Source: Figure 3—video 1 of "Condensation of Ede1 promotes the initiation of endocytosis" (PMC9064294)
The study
The authors use live fluorescence imaging of Saccharomyces cerevisiae to examine how Ede1, an early-arriving protein of clathrin-mediated endocytosis, is distributed in cells, how this depends on its amount, and which parts of the protein matter.

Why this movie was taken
It follows cells while Ede1 production is switched on. Two strains are mixed in one field. One carries EGFP-Ede1 under the GALS promoter (repressed by glucose, induced by galactose) and has the green label only. The other, the reference, expresses Ede1-EGFP and the late coat protein Sla1-mCherry from their endogenous loci (green and magenta), so magenta identifies the reference cells. The carbon source was changed from glucose to galactose before imaging. Spinning-disk confocal; single panel. The printed clock, read as hours:minutes, runs from 00:15 to 08:15. Scale bar 2 µm (stated for the matching figure panel).

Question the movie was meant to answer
How do the amount and location of green Ede1 signal, at the cell edge and in the cytoplasm, change over time in the induced cells compared with the reference cells?

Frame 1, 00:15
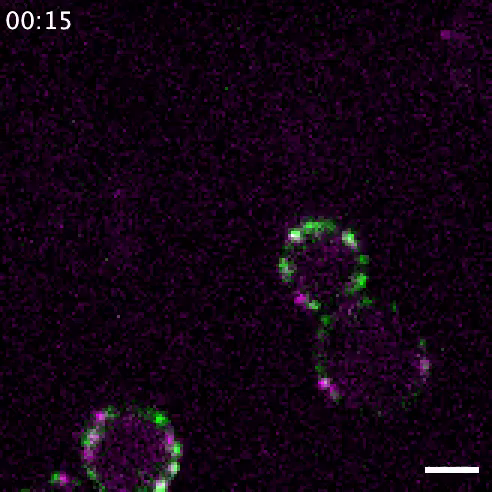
Budding yeast take up plasma membrane through clathrin-mediated endocytosis, which builds short-lived protein patches on the inner face of the membrane. Ede1, a multivalent scaffold related to mammalian Eps15, is known from other work to arrive among the first proteins and promote site initiation. Sla1 joins later with the coat that links to actin assembly, and Ede1 leaves around the time the membrane bends inward.

The reference cells show this normal arrangement: Ede1 sits in discrete cortical patches, with little in the cytoplasm. Some patches carry Ede1 alone, some both proteins and a few mainly Sla1, as expected if sites at early, intermediate and late stages coexist. Ede1 patches are denser and brighter on the smaller cell of the joined pair, probably a large bud, fitting the known concentration of yeast endocytosis at growing surfaces.

No cell with Ede1 alone can be made out, so any GALS cells in the dark area are still essentially uninduced. Fifteen minutes is early for galactose sensing, relief of glucose repression, translation and EGFP maturation. The experiment asks where Ede1 goes as its amount climbs from near zero to, and perhaps beyond, the endogenous level: only into membrane sites, or also into the cytoplasm once those sites cannot absorb more.

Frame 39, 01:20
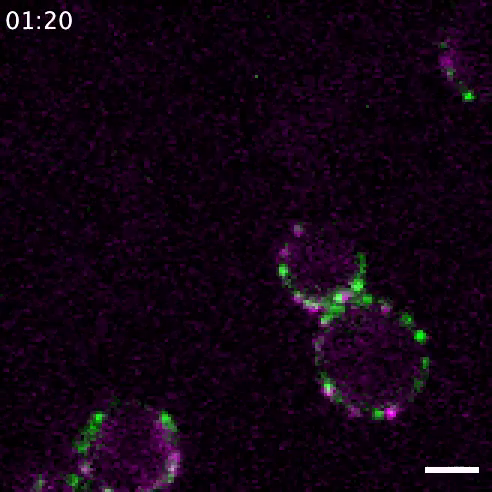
The joined reference pair is probably going through cytokinesis, and its endocytic machinery has moved to the division site. The dense Ede1 on the smaller cell's outer cortex thins to scattered patches by 00:25, while Ede1 gathers at the neck, strongly by 00:35. Sla1 is prominent there by about 00:45, so the neck sites probably mature into late coats rather than just storing Ede1. The neck signal persists to 01:20, now lying along the two facing cortices. This supports the reading of the smaller cell as a large bud: in budding yeast, polarized secretion is known to turn to the neck late in the cycle, and local endocytosis recycles membrane and septum-building enzymes. The mother's cortex also carries more patches from about 00:55.

Ede1 in the reference cells stays cortical, with little in the cytoplasm. The cell at the upper edge carries both markers, so it too is a reference cell. No Ede1-only cell has appeared, so GALS output remains below detection.

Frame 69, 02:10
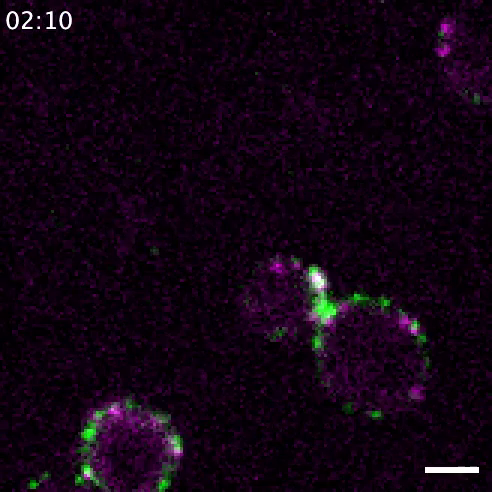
The first GALS cell has probably begun making EGFP-Ede1, and even this trace is at the membrane. Single views show little more than specks, but the dots from 01:35 to 02:10 taken together lie on a circle about 4 µm across, the edge of a round cell in the formerly dark left area. No Sla1-mCherry marks it, and its interior is indistinguishable from empty field. The cell above the joined pair is only just emerging.

The joined reference pair has probably finished cytokinesis and is starting to separate: the daughter swings around its attachment to the mother, most noticeably between 01:35 and 01:50, as expected once the septum is being digested and the rigid neck becomes a hinge. Ede1 does not disperse from the junction. The band along the facing cortices opens into a V, with one arm on the daughter from about 01:55 and one on the mother's shoulder by 02:05. Sla1 overlaps both arms at 02:05, so late coats assemble on both cells. This may be continuing septum remodelling or new polarity beside the old neck, where haploid yeast typically bud; no bud is visible yet.

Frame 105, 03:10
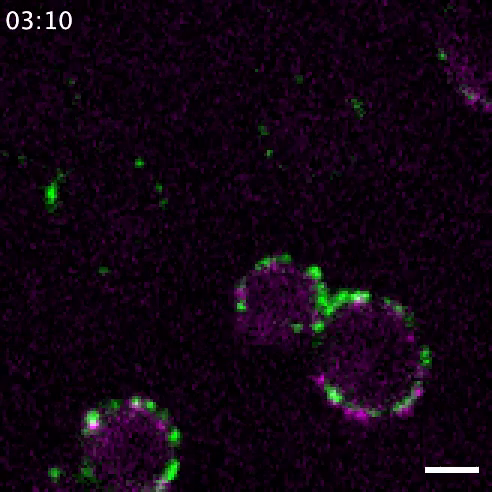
The GALS cells now make clearly detectable EGFP-Ede1, and it goes to discrete membrane sites. Patches without Sla1-mCherry trace parts of the left-hand cell and of the cell above the joined pair from 02:25, and most of the left-hand cell's outline by 02:45 to 02:50. Interiors remain at background, so scarce Ede1 is apparently captured efficiently at the cortex, although the display would hide a faint soluble pool.

One site then breaks away from the rest. On the left-hand cell's edge, where other cells adjoin it, a small patch appears at 02:55 and gains about fivefold in signal by 03:10, becoming a cluster roughly 0.7 µm long, while the ordinary patches of that cell change little. Such local growth could be a zone of concentrated endocytosis, such as a bud site or old neck, or the start of an unusually stable Ede1 assembly. The cell's membrane is therefore not filling evenly as synthesis rises.

In the reference pair, Ede1 still flanks the junction on both cortices, with Sla1 coming and going within it. Neither cell has a visible bud.

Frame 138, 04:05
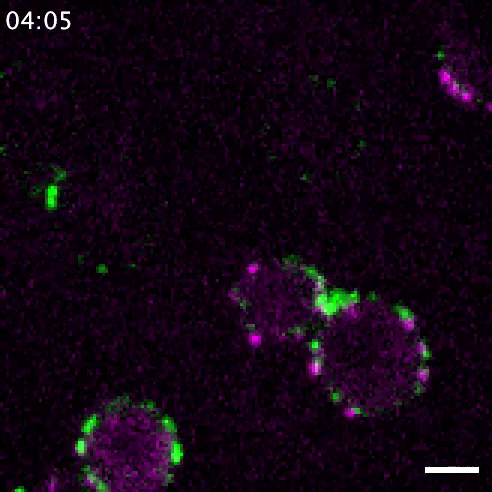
The GALS cells still make little EGFP-Ede1, and what is visible stays at membrane sites. The left-hand cell's ordinary patches stay at about the same overall level, while its elongated cluster gains roughly two thirds, most of it by 03:35, then holds. The cluster sometimes extends into a chain along the cell edge (03:35 to 03:55) and is compact again by 04:05. In other work Ede1 patches lasted about a minute and a half on average, some over three minutes [PMC11451990], so a cluster lasting an hour is either a zone that keeps renewing its sites or an unusually stable assembly. Other specks are sparse and change from view to view. Interiors stay at background, although a low soluble pool could be lost in the dark display.

In the reference pair, Ede1 fills the cleft into a denser mass by 03:55 to 04:05, mainly against the mother's shoulder, with Sla1 partly overlapping. It covers no more area than the V did an hour or two earlier, so the existing zone is probably rearranging rather than a bud emerging. Patches elsewhere on both cells keep turning over.

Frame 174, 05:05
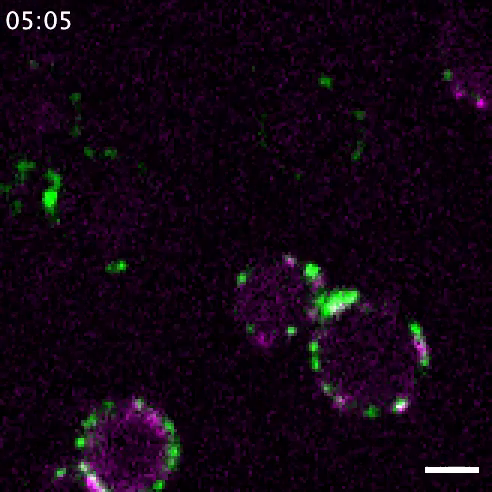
The GALS cells are accumulating EGFP-Ede1 slowly and unequally. The upper-left cell and the cell above the joined pair gain cortical patches, and by 04:50 to 05:05 both show parts of a rounded outline. The left-hand cell's ordinary patches change little in total. Instead, its lower edge repeatedly carries a row of two or three patches from about 04:25. At 04:40 these join into a bright bar that dims again by 04:50, and two adjoining patches remain by 05:05, so sites there form close together but do not yet hold. Interiors remain at background, so cortical sites probably still take up most of the new protein. Patches are sparser than in reference cells. The elongated cluster persists, now for about two hours, supporting a continually used zone or an unusually stable assembly.

In the reference pair, the dense Ede1 mass stays on the mother's shoulder without clearly enlarging. Sla1 overlaps it strongly at 04:25, 04:45 and 05:05 but less between, suggesting that coats keep maturing within a lasting zone of initiation. The daughter also keeps bright Ede1 on its facing shoulder.

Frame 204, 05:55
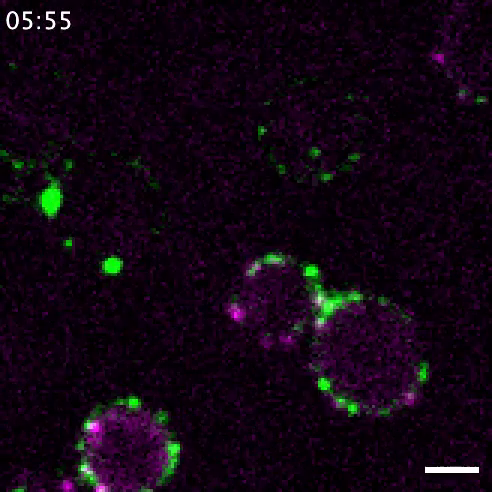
EGFP-Ede1 in the left-hand GALS cell condenses into large lasting assemblies. Between 05:05 and 05:10, the two patches on its lower edge become one bright bar with about three times their signal. The bar stays near 0.9 by 0.5 µm until 05:35 and then rounds to about 0.6 µm by 05:50 without gaining signal, as deformable material drawing together would. The elongated cluster brightens over the same period, lengthens at 05:20 to 05:25, and settles by 05:30 as an oval about 0.9 by 0.7 µm. I now favour stable Ede1 assemblies over a continually renewed bud or neck zone. Overexpressed Ede1 is known to form large assemblies in yeast [PMC4299599]. A smaller spot also holds its place between the two bodies from about 05:20, peaking at 05:45.

This cell's ordinary patches are then no denser than those of the cell above the joined pair, which forms no lasting body, so patch density alone does not predict assembly. Soluble signal stays near background; one bright spot lies inside that other cell's outline at 05:50 to 05:55.

Reference cells form no comparable rounded bodies.

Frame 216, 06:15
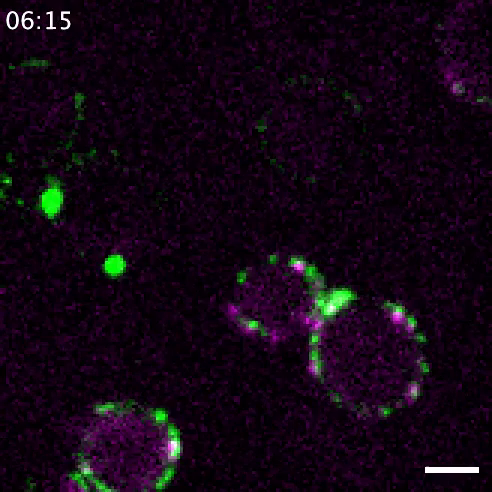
The left-hand GALS cell keeps both large EGFP-Ede1 bodies in place while smaller sites around them come and go. Several spots brighten near its upper edge at 06:00, at least one of them inside the outline, and most have gone by 06:05. The smaller spot between the two bodies, present for about 40 minutes, fades at 06:00 and is gone by 06:05. Long life therefore comes in degrees: the small assembly dissolved or left the focal plane, while the large ones persisted. The lower body enlarges from about 0.6 to 0.7 µm across, so it is still gaining Ede1, although saturation hides how much. Few patches trace this cell's edge now, but the lower body sits where its outline ran earlier, so it is probably cortical. The cell above the joined pair has only faint cortical patches, and diffuse interior signal stays at background.

In the reference pair, Ede1 in the cleft looks thicker on the mother's shoulder at 06:15, with Sla1 inside it, but its area is within the range seen over the past half hour. This is therefore continued rearrangement of a lasting zone rather than evidence for a bud.

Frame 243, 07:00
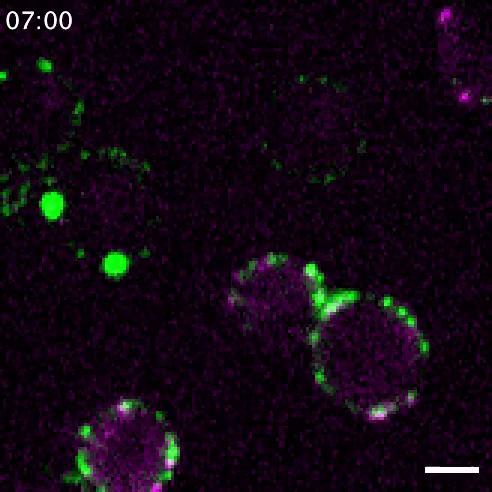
The two large EGFP-Ede1 bodies keep accumulating protein while ordinary sites multiply around them. The lower body grows from about 0.7 to 0.8 µm across by 06:50, with roughly a third more area, and stays round; saturation means the true gain could be larger. The left-hand body lengthens to about 1.3 µm at 06:45 and shortens to about 1.0 by 0.8 µm by 07:00. That could be a deformable condensate relaxing, or a neighbouring patch touching it and leaving.

By 07:00 faint patches again trace the left-hand cell's edge through the lower body, and the same outline reaches the left-hand body, which also adjoins neighbouring cells. The upper-left cell gains most in ordinary patches, and its outline becomes easy to follow. Interiors stay at background, so the bodies coexist with normal-looking sites and have not visibly drained them.

In the reference pair, Ede1 forms a V along both cortices of the cleft, with Sla1 coming and going. The zone swells around 06:20 to 06:30, shrinks by 06:40 and swells again by 06:55 without lasting outward growth, so a shared cleft zone of persistent endocytosis fits better than a bud.

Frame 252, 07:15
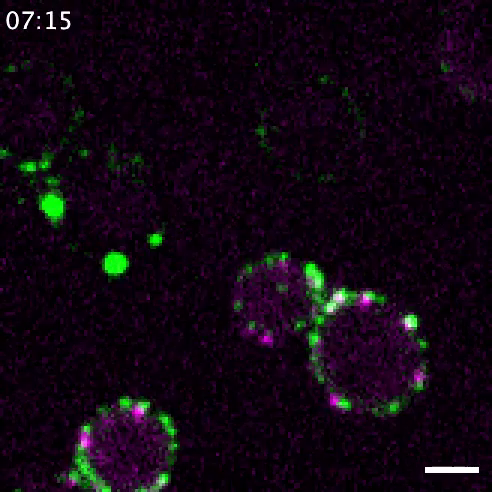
The GALS cells keep their two large EGFP-Ede1 bodies in place while the smaller patches around them turn over, so these assemblies continue to outlast ordinary endocytic sites. The left-hand body extends a short tail by 07:10 and keeps it at 07:15, so the rounding I noted at 07:00 was not a one-way relaxation; a neighbouring patch touching or joining the body could explain the tail. The lower body stays round. On the cell edge beside it, a patch faint at 07:10 is bright at 07:15, perhaps a new assembly starting, though a normal patch could do this too and only persistence will tell. Interiors remain at background, and the cell above the joined pair stays sparsely labelled.

In the reference pair, Ede1 forms a nearly continuous arc on the mother's shoulder at 07:10, then resolves into separate patches by 07:15, with strong Sla1 at the cleft. This remodelling within minutes shows that the cleft zone persists while its individual sites renew.

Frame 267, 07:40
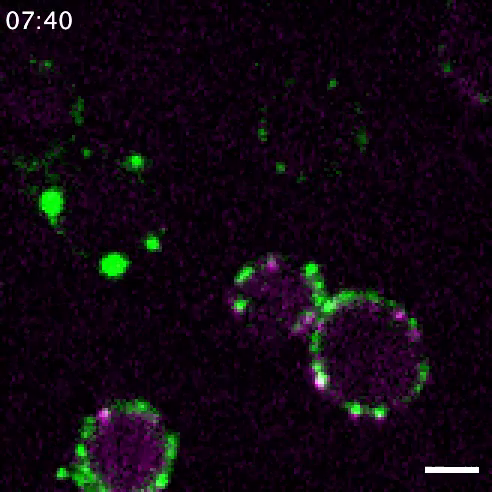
The left-hand GALS cell now holds a third long-lived EGFP-Ede1 assembly: the patch that brightened beside the lower body at 07:15 is there in every view to 07:40. It grows to about 0.6 µm by 07:30, then starts to shrink. Twenty-five minutes in place is much longer than a normal endocytic site usually lasts, so local nucleation of another condensate-like body is more likely than a passing patch, although views five minutes apart cannot exclude repeated use of one site. The lower body enlarges again at 07:35, to about 0.9 µm.

At 07:40, faint patches trace the edge between the left-hand and lower bodies, as expected if all three assemblies lie on this cell's cortex. They have not merged, perhaps because membrane attachment holds them apart. The left-hand body still carries a tail, and another patch brightens near the upper edge at 07:35 to 07:40.

Diffuse interior signal stays at background. The cell above the reference pair is sparsely labelled, except for one bright spot inside its outline at 07:35, perhaps a site on its upper surface or a mobile cytoplasmic particle.

In the reference pair, Ede1 persists at the cleft as Sla1 comes and goes, with no bud resolved.

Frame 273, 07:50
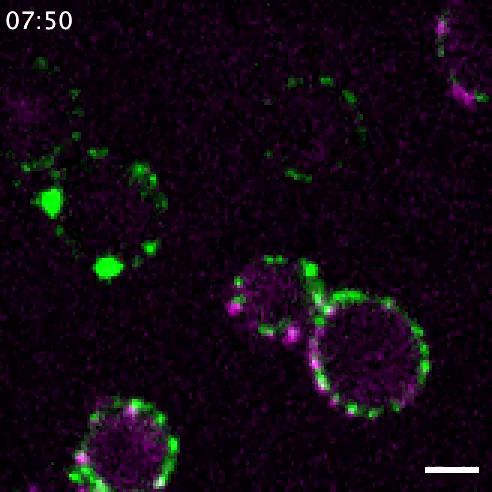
The left-hand GALS cell now carries normal-looking endocytic patches and large EGFP-Ede1 bodies on the same membrane. By 07:50 patches trace most of its rounded edge, and the left-hand, lower and third assemblies all touch that outline; the left-hand one also adjoins neighbouring cells. The patch near its upper edge spreads by 07:50 into several dimmer patches, behaving more like a group of ordinary sites than another lasting body.

The third assembly is disappearing gradually. After about 35 minutes it has only about half the signal it had at 07:30 and has narrowed to about 0.4 µm. The lower body does not shrink with it, so loss of focus alone is unlikely; slow dissolution fits better.

The left-hand body loses its downward tail and the lower one becomes wider than tall, so neither is simply rounding up; deformable material or touching patches could explain this. The cell above the reference pair shows more of its outline, but only in faint patches. Interiors remain at background.

In the reference pair, Ede1 stays concentrated at the cleft while individual sites change, and Sla1 appears along the mother's flank just below it.

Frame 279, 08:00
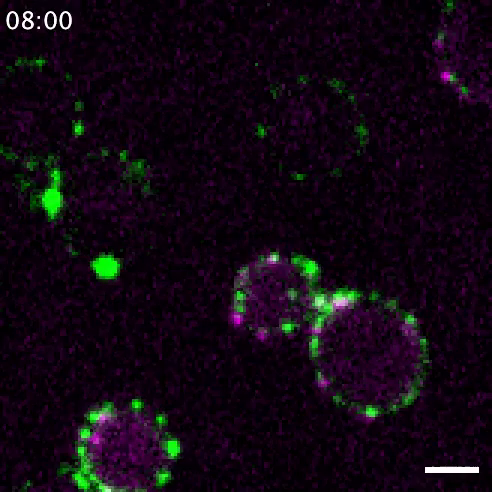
The left-hand GALS cell has lost its third EGFP-Ede1 assembly: it is barely above the cortical patches at 07:55 and gone by 08:00. Its signal rose for about twenty minutes and then fell over about twenty-five at nearly one place, so a small assembly that grew and dissolved fits better than a string of unrelated endocytic events, although a repeatedly used site is still possible. Neighbouring patches on that edge fade too, so a small focus change could contribute. The two large bodies remain bright, suggesting that size favours survival. The lower one stays about 0.8 µm across, while the left-hand one carries a tail toward the adjoining GALS cell, so a touching patch or a deforming body both remain possible.

That adjoining cell now shows much of its outline in small patches, as does the cell above the reference pair. Interiors remain near background, so visible Ede1 still resides at membrane sites and large assemblies.

In the reference pair, Sla1 overlaps Ede1 strongly on the daughter's side of the cleft at 07:55, then on the mother's shoulder at 08:00, consistent with coats maturing at different sites within a lasting Ede1 zone.

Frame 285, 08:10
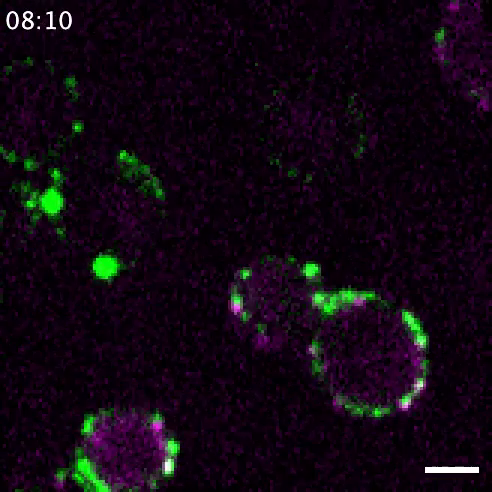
The left-hand GALS cell keeps most of its visible EGFP-Ede1 in its large bodies while its ordinary sites rearrange around them. The tail on the left-hand body becomes a small patch lying against a rounder body by 08:10, with several other small patches crowding its sides. That favours neighbouring patches touching the body over the body itself deforming, at least this time. The lower body stays about 0.8 µm across, and no third assembly returns beside it.

On the same cell's upper edge, patches brighten at 08:05 and form a band about 2.5 µm long by 08:10. Because Ede1 sites have recurred there since 07:35, this may be a polarized zone of endocytosis, although the band is broad, as tilted membrane would look, and no bud is visible. The cell above the reference pair fades again, perhaps partly through focus. GALS-cell interiors stay close to background.

In the reference pair, Ede1 spreads into an arc along the mother's shoulder. Sla1 peaks on her far flank and underside at 08:05, then at other sites by 08:10, showing normal coat turnover.

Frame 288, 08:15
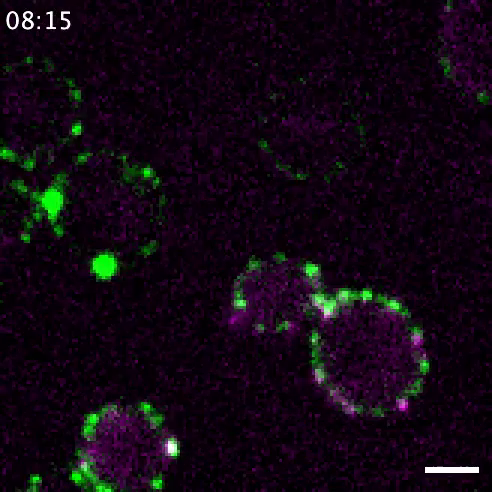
The GALS cells end the movie with EGFP-Ede1 in two membrane-associated forms: small patches that change between successive views, and two large bodies that persist. In the left-hand cell, the upper band breaks into separate patches by 08:15 while new ones appear along its flank, which weakens my polarized-zone suggestion. The lower body stays round on this cell's edge. The left-hand body becomes elongated, with patches running from it along several cell edges. It lies on the left-hand cell's outline but exactly where neighbouring cells meet, so which membrane holds it is unresolved.

Interiors are near background, at most as bright as reference interiors, and the cell above the reference pair has only faint patches. Induction is therefore uneven, but ordinary cortical labelling does not predict bodies: the upper-left cell now has patches about as dense as the left-hand cell's, yet no body clearly its own. Nucleation at particular places, or total amounts this plane does not show, must also matter.

In the reference pair, the mother's arc resolves into discrete patches and Sla1 strengthens at the cleft. Normal turnover continues, without comparable rounded bodies or a resolved bud.

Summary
Ede1 is an early scaffold that promotes endocytic site initiation; from other work, Sla1 then joins with the later coat. Reference cells show changing Ede1 and Sla1 patches at the cortex throughout. In the joined reference pair, both gather at the neck from 00:35 to 01:20, probably during cytokinesis, and Ede1 stays concentrated in the cleft until 08:15.

GALS cells are undetectable at 00:15. Faint edge dots build up on the left-hand cell from about 01:35, and patches outline much of it by 02:45. On its edge, where neighbours meet, a cluster appears at 02:55, grows about fivefold in 15 minutes and is a compact body by 05:30. On its lower edge a row of patches becomes a bright bar between 05:05 and 05:10 and rounds by 05:50. Both bodies last to the end; two smaller assemblies on this cell last only about 40 minutes (05:20 to 06:00, 07:10 to 07:55). Scarce Ede1 is therefore captured at membrane sites, and later also held in long-lived assemblies, probably condensates. In a bleaching movie of Ede1-overexpressing cells from the same study, bleached and unbleached parts of such bodies become nearly equal within about 10 s, so they mix internally.

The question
The movie answers partly. Induced cells go from no visible EGFP-Ede1 to sparse edge patches (02:45 to 04:05), then patches plus two bright bodies about 0.6 to 1.3 µm long (05:30 to 08:15). By 08:15 the edge signal outside the bodies, as displayed, is roughly 40 to 50% of the reference mother's in two induced cells and under 20% in the cell above the pair. The reference mother's own edge signal rises about 1.5-fold after 05:00, so the reference is not constant. The lower body alone shows more signal than all ordinary patches of its cell in this plane. No clear cytoplasmic pool accumulates: induced interiors stay at or near background and end no brighter than reference interiors. This is a weak test, because the display turns faint signal black and even normal cytoplasmic Ede1, known from other work [PMC4299599], barely shows. Saturation, one focal plane and few cells prevent finding an amount threshold.

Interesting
1. Large bodies coexist with dim patches. When the lower body formed, its cell's ordinary patches were no denser than those of the cell above the pair, which never formed a lasting body. Bodies may nucleate locally and draw in new Ede1. Fairly sure of the coexistence, unsure of the cause. Test: measure total, patch, body and soluble Ede1 in unsaturated z-stacks.

2. Small assemblies grew and vanished while large ones lasted. This fits size-dependent stability, though focus or repeated site use could mimic it. Moderate confidence. Test: image in 3D every few seconds and relate peak size to survival.

3. No cell shows a resolved bud after the pair's division, and measured cell diameters stay nearly constant for the last six hours, yet the reference pair keeps Ede1 in the cleft. The sugar shift or imaging stress may stall growth with partial polarity retained. Fairly sure of the lack of growth in this plane, unsure why. Test: image Cdc42 polarity and budding with and without the shift, at lower light dose.

